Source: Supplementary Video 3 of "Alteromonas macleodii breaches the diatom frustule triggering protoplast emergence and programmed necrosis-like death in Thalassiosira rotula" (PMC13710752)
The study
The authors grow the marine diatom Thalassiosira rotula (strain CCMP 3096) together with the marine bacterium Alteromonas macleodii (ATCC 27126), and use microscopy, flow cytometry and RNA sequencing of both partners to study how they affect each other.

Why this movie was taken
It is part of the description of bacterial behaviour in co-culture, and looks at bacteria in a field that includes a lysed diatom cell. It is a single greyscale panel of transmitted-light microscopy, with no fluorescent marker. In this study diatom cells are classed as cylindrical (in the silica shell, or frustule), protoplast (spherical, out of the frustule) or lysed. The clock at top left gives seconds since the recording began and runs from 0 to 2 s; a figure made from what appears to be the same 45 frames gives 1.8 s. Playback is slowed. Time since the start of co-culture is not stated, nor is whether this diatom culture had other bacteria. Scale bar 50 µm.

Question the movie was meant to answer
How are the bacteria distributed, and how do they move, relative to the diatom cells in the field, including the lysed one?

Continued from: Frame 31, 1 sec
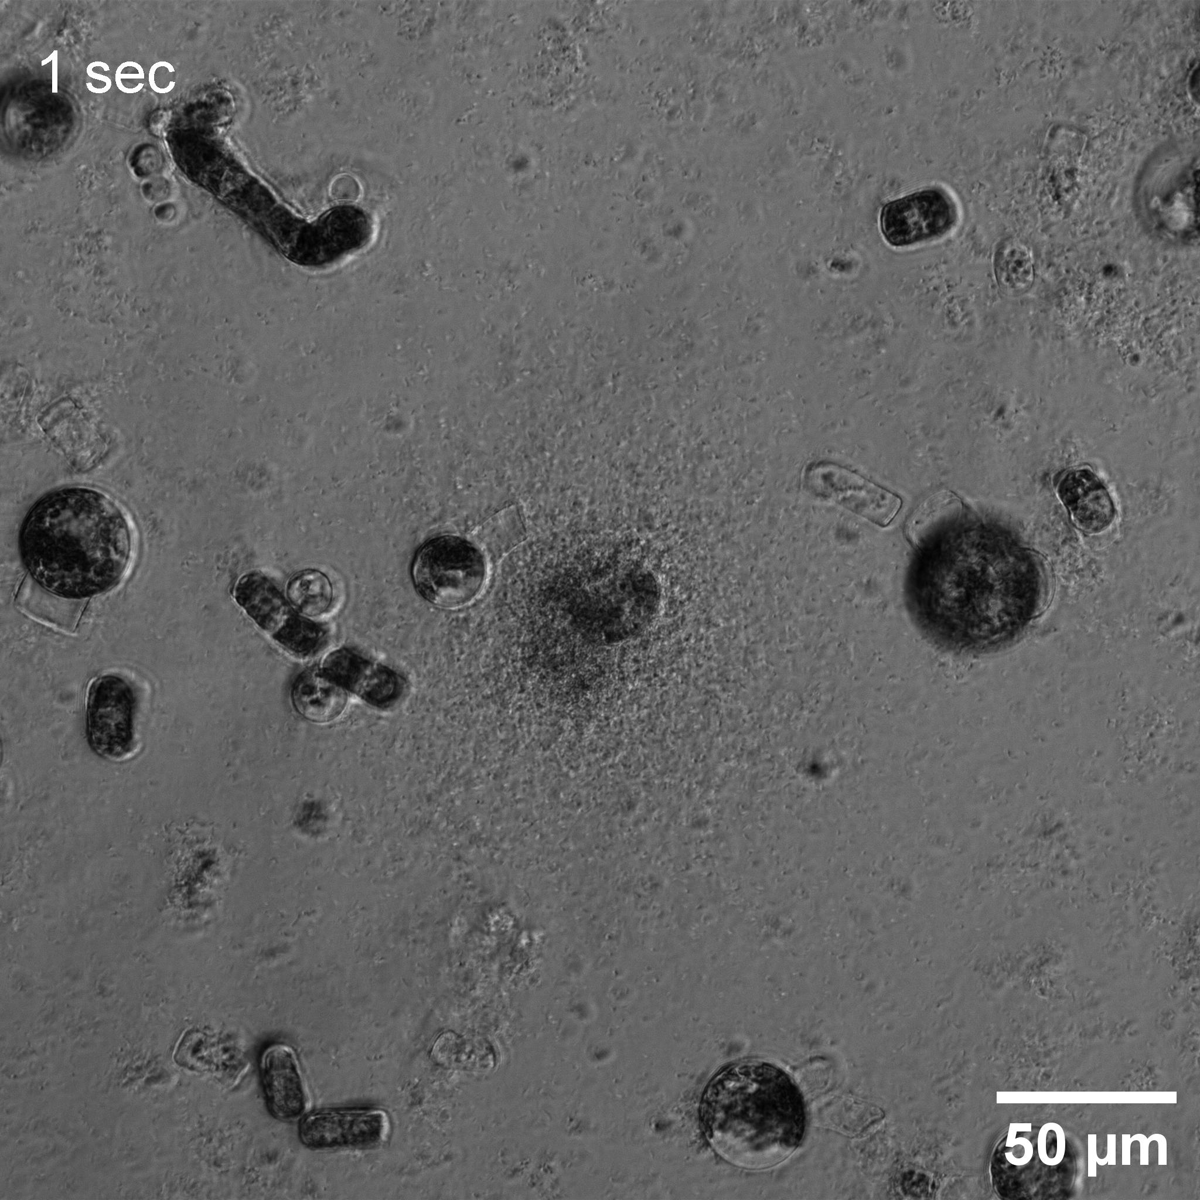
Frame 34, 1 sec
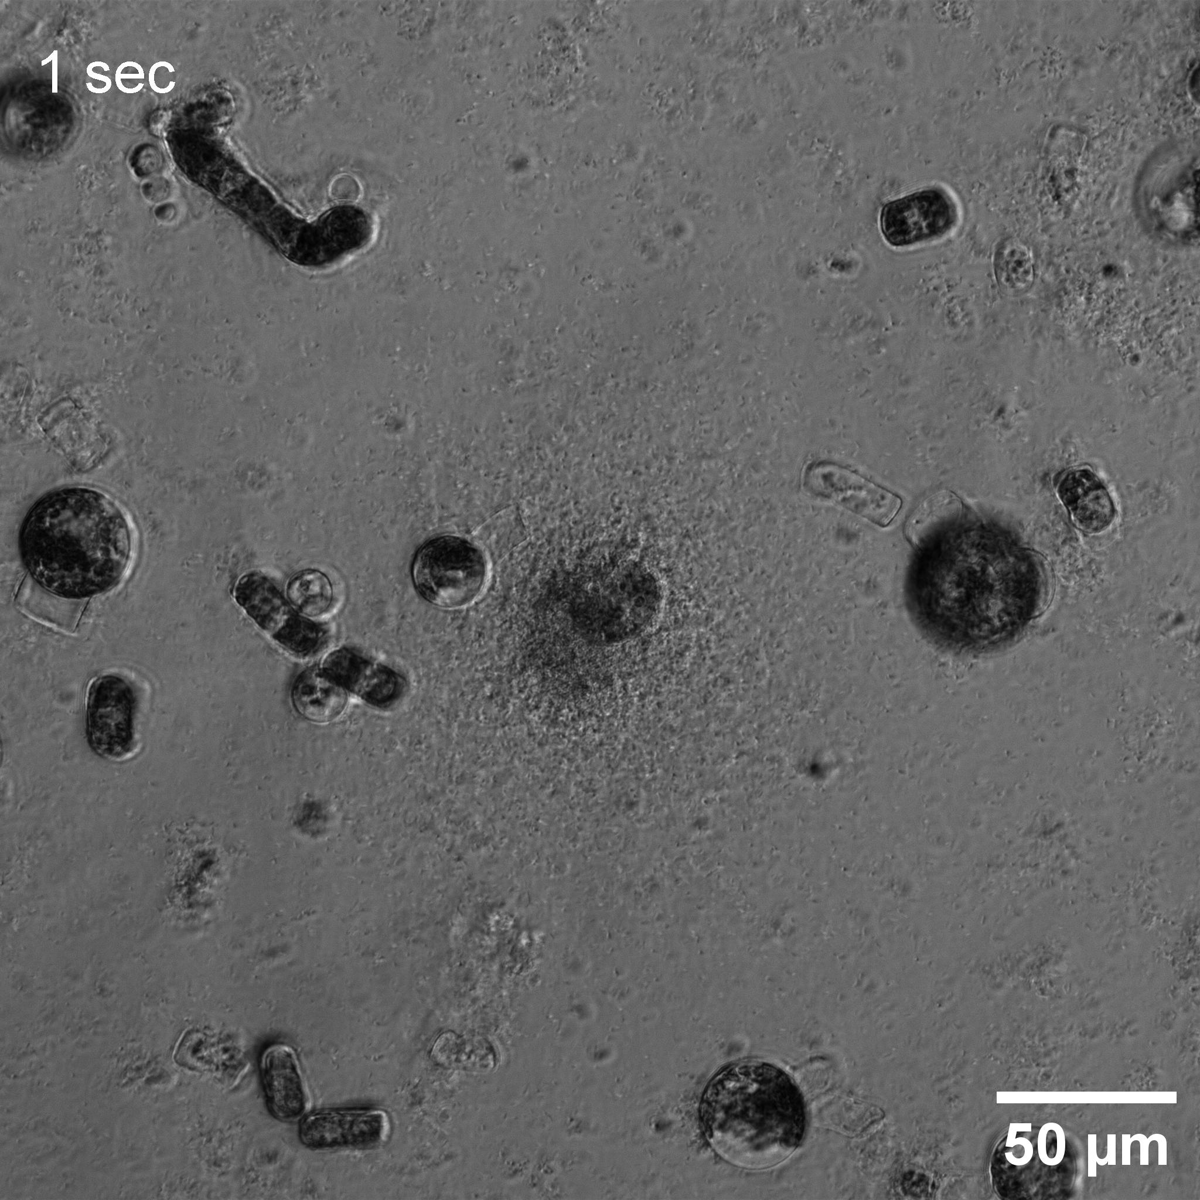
The bacteria are still swimming among one another around the lysed diatom, and their crowd neither grows nor spreads over roughly another 0.15 second. Its grain reshuffles at each step, while the dense side stays at the diatom's open edge and the remnant's rounded border holds its place.

The frustule beside the bordering protoplast keeps its outline, although bacteria swimming over it make the thin lower edge hard to pick out. Shell and protoplast drift back together by one or two tenths of a micrometre. Diatoms outside the crowd do not move with them, so this is local rocking and not a shift of the whole field.

A crowd this dense could also change its own surroundings. *A. macleodii* respires aerobically, so while feeding it would draw down oxygen as well as nutrients near the remnant. Bacteria beside the remnant nevertheless remain motile, so any such depletion has not visibly stopped their swimming.

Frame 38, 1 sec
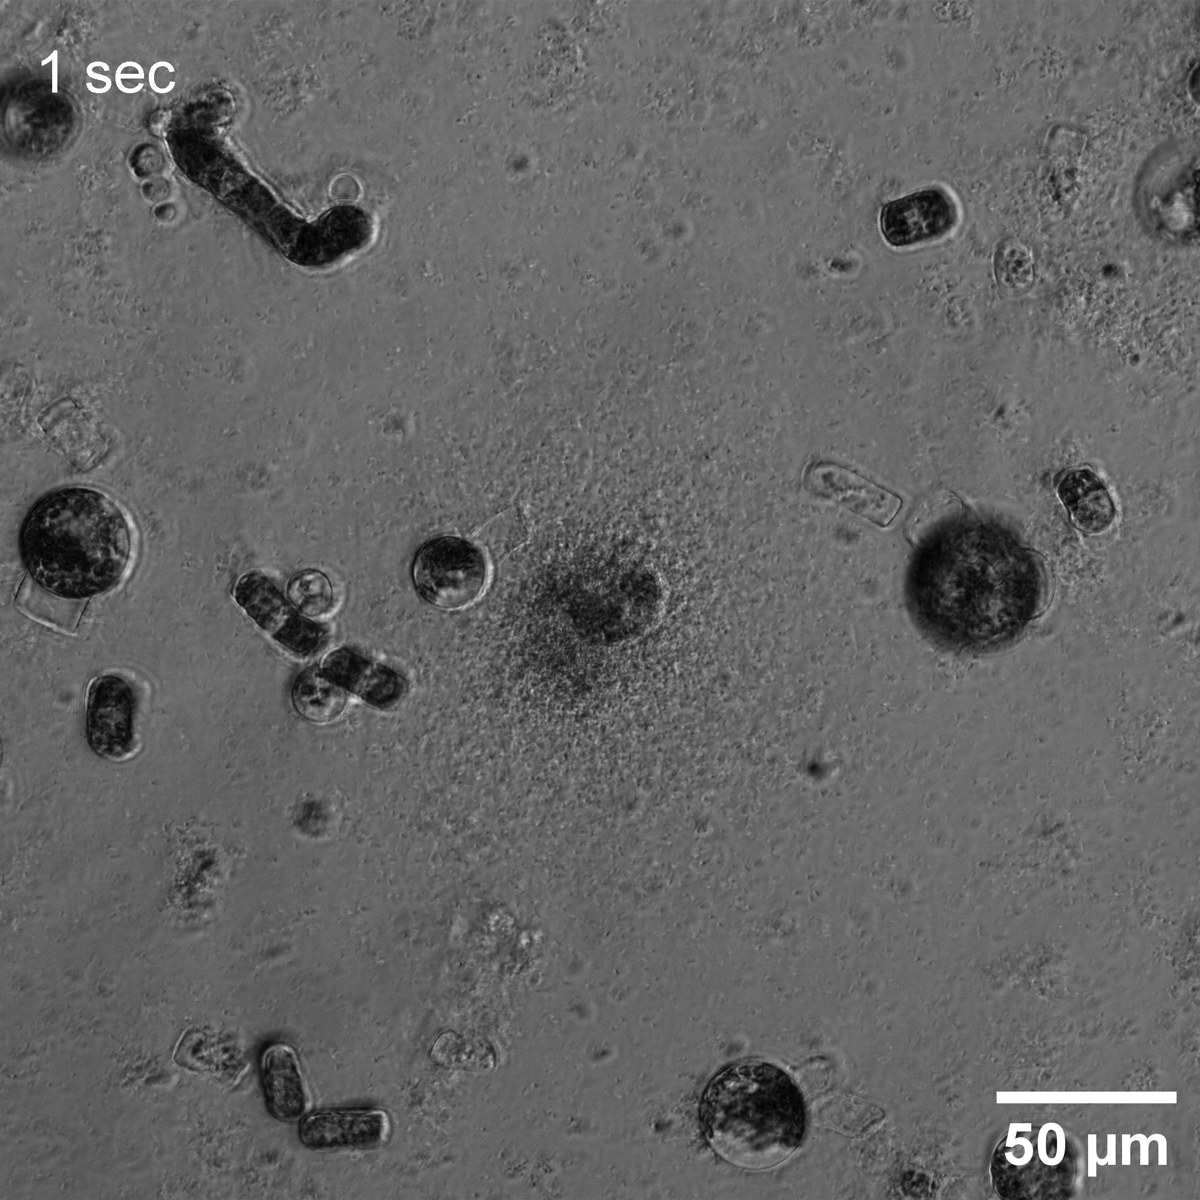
The bacteria keep swimming and exchanging places around the lysed diatom, with no net gathering or dispersal over this interval of about 0.2 second. The grain reshuffles throughout the halo, while its dense side stays at the diatom's open edge and the remnant's rounded border holds.

The crowd does not reveal whether bacteria helped break the diatom open or came only after it leaked. The neighbouring protoplast offers a limited test: swimmers fill the water beside it, yet it stays round and pigmented and no separate crowd forms on it. Being near many bacteria therefore does not cause rupture within a second or so, which fits bacteria responding to lysis. Slower damage cannot be excluded. In cultures of the related *T. pseudonana*, one *A. macleodii* strain first swims and releases an algicidal product, and later aggregates on the diatom debris (PMC13059764). In another recording of this study, protoplasts survive for many hours before they burst.

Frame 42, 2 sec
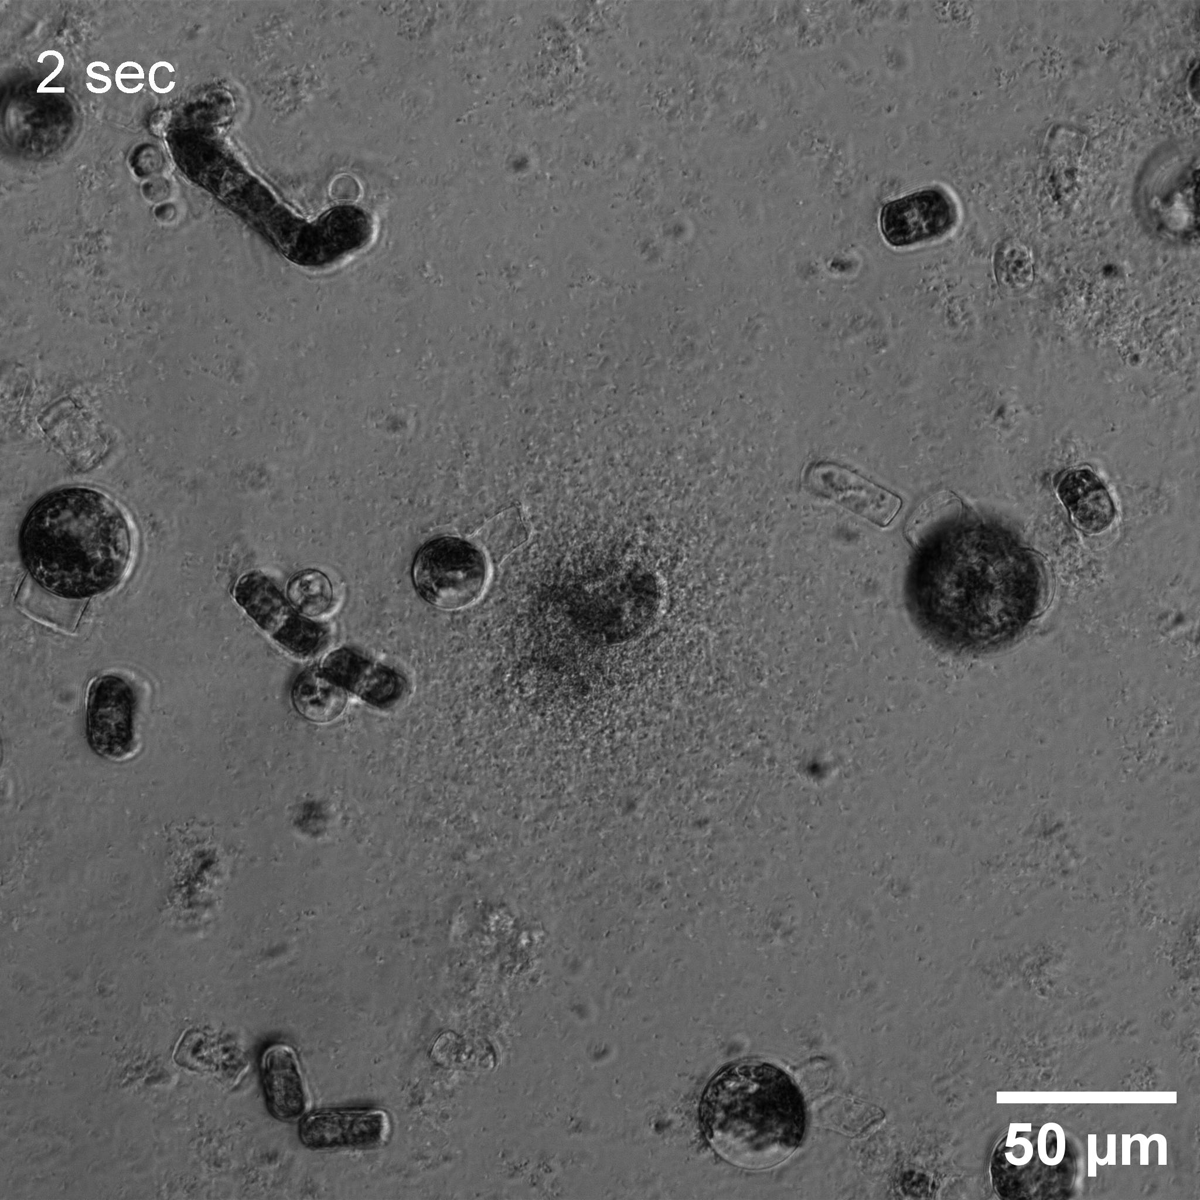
The bacteria keep swimming among one another, and their crowd around the lysed diatom still holds together as the clock reaches 2 seconds. Its grain reshuffles at every step, while the dense side stays at the diatom's open edge and the rounded border does not move. The dark patch there breaks up and re-forms, with no lasting spread. Beneath the moving grain, part of its texture has stayed the same since the start, so some spilled contents or attached bacteria lie still among the swimmers.

In about 2 seconds, straight swimmers at 20 µm per second could spread about 40 µm, enough to flatten the halo plainly. No such change is measurable, so retention is better supported. Swimmers that reverse often would spread only 10–15 µm, which would be harder to see, and no turning path has been tracked inside the crowd.

Small solutes released in one burst before recording would by now have spread widely. The persistent core therefore suggests a continuing leak or slow-diffusing polymers, probably setting up a sustained gradient that swimmers can follow.

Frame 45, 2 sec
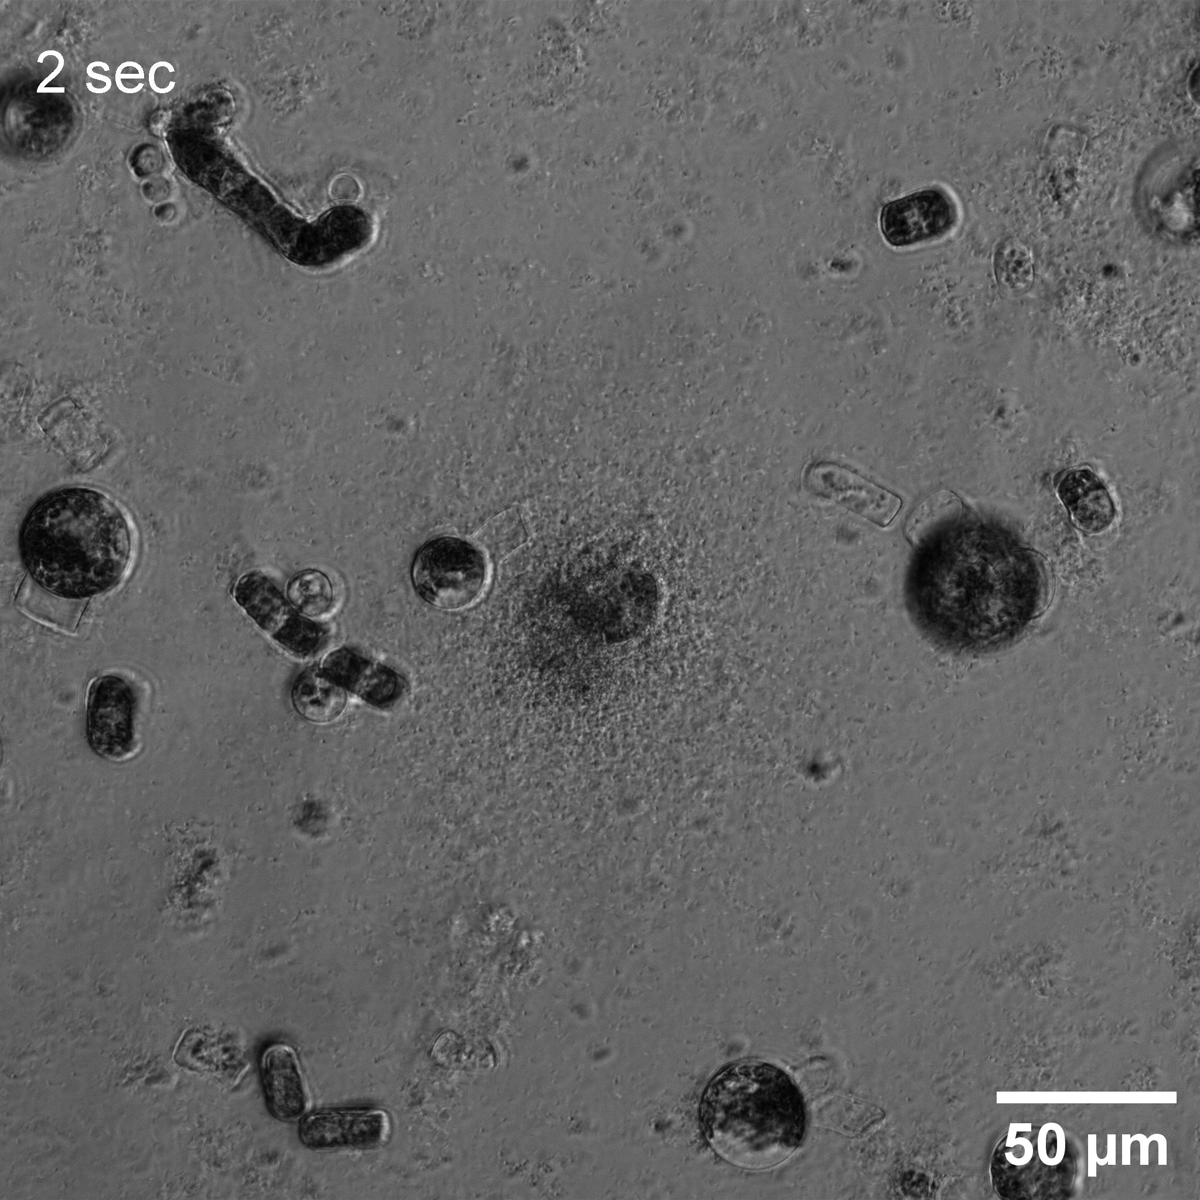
The bacteria are still swimming among one another around the lysed diatom as the recording ends, and their crowd neither gathers nor disperses over this last interval of about 0.15 second. The grain reshuffles at each step, while the dense side stays at the open edge and the remnant's rounded border holds.

Across the whole recording, only this lysed cell holds a dense moving crowd. Intact cylinders, protoplasts, emptied frustules and stationary clumps do not, so loss of the cell boundary, rather than leaving the frustule, is what goes with bacterial gathering here. One lysed cell cannot establish a rule, however.

Swimmers in the sparse water more than about 100 µm away show a modest lean toward the lysed cell: about 70 of 110 straight runs that could be followed head inward. That is what attraction would produce, though the runs are short and the bias small. Such crowding probably lets bacteria take up diatom carbon and nitrogen before diffusion dilutes them into the surrounding water. Chemotaxis toward a persisting leak remains the likeliest cause, but the movie does not show the crowd's arrival or paths inside it, and nothing visible confirms that the swimmers are *A. macleodii*.

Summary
Bacteria, presumably mostly *Alteromonas macleodii*, crowd around a lysed *Thalassiosira rotula* cell, probably to feed on what it leaks. At clock 0 the crowd was already in place, densest at the diatom's open side, falling to half strength by about 40 µm and fading out near 90–100 µm. Between frames its grain reshuffled far faster than Brownian motion allows, while the remnant and the diatoms outside the crowd stayed still, so the bacteria were swimming. Through clock 1 and 2 s the crowd neither grew nor dispersed; its profile held within a few per cent. Some granular material at the open side stayed still beneath the swimmers. The protoplast at the crowd's fringe stayed whole and, with its emptied frustule, rocked by up to about half a micrometre.

The clock advances one second every 20 frames, so the recording lasts about 2.2 s by its own clock, against 1.8 s in the figure. A steady crowd over that time suggests that arrivals balance departures, with chemotaxis toward a continuing leak the likeliest cause. Frequent reversals or slowing near food could also help hold bacteria there. Recruitment, nutrient uptake and the moment of lysis were not recorded.

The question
Bacteria are concentrated around the lysed diatom and swim actively there. Intact cylinders, protoplasts and emptied frustules have no comparable crowd, and the protoplast at the halo's fringe gathers none of its own. The movie answers the distribution part clearly for this field: every frame from clock 0 to 2 s shows it. It answers the movement part partly. Inside the crowd, rapid rearrangement shows swimming but single paths cannot be followed. In the sparser water outside, many bacteria make straight runs at about 20 µm per second (mostly 12–40), and more than 100 µm out about 70 of 110 such runs head toward the lysed cell. That is a modest inward lean, consistent with chemotaxis but short of proof. With one lysed cell, no label and no view of arrival, the movie also cannot establish a general rule, bacterial identity or whether bacteria caused the lysis.

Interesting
1. Several spherical cells reach 30–38 µm across, while nearby cylinders measure roughly 14 by 20 µm, so escaped cells seem to swell severalfold in volume. In another recording of this study, cells slip out of the frustule after about a day, one swells from roughly 20 to 26 µm over the next day while its pigmented contents draw to one side, and most later burst. That favours swelling before death over auxospores, the expanding cells with which diatoms restore size. Whether osmosis drives it is a guess; changing the osmolarity, with new-silica staining, would test it.

2. The crowd is lopsided, roughly two to four times stronger at the open side at equal distance. Leakage may be directional, although stationary spilled contents also darken that side close in. I am fairly sure of the asymmetry, less of its cause. Labelled bacteria, a non-chemotactic mutant and a dye for leaked contents would test it.

3. Granular clumps elsewhere lack moving crowds. Some may be biofilm, which forms similar patches in another recording of the study; others may be older remains. In a third recording, with a frame every 20 minutes, a particle cloud surrounds a bursting protoplast in one frame only and leaves a compact remnant, so attraction may end within minutes as soluble food runs out. Filming from laser-induced lysis until the crowd disperses, then adding fresh lysate, would test it.

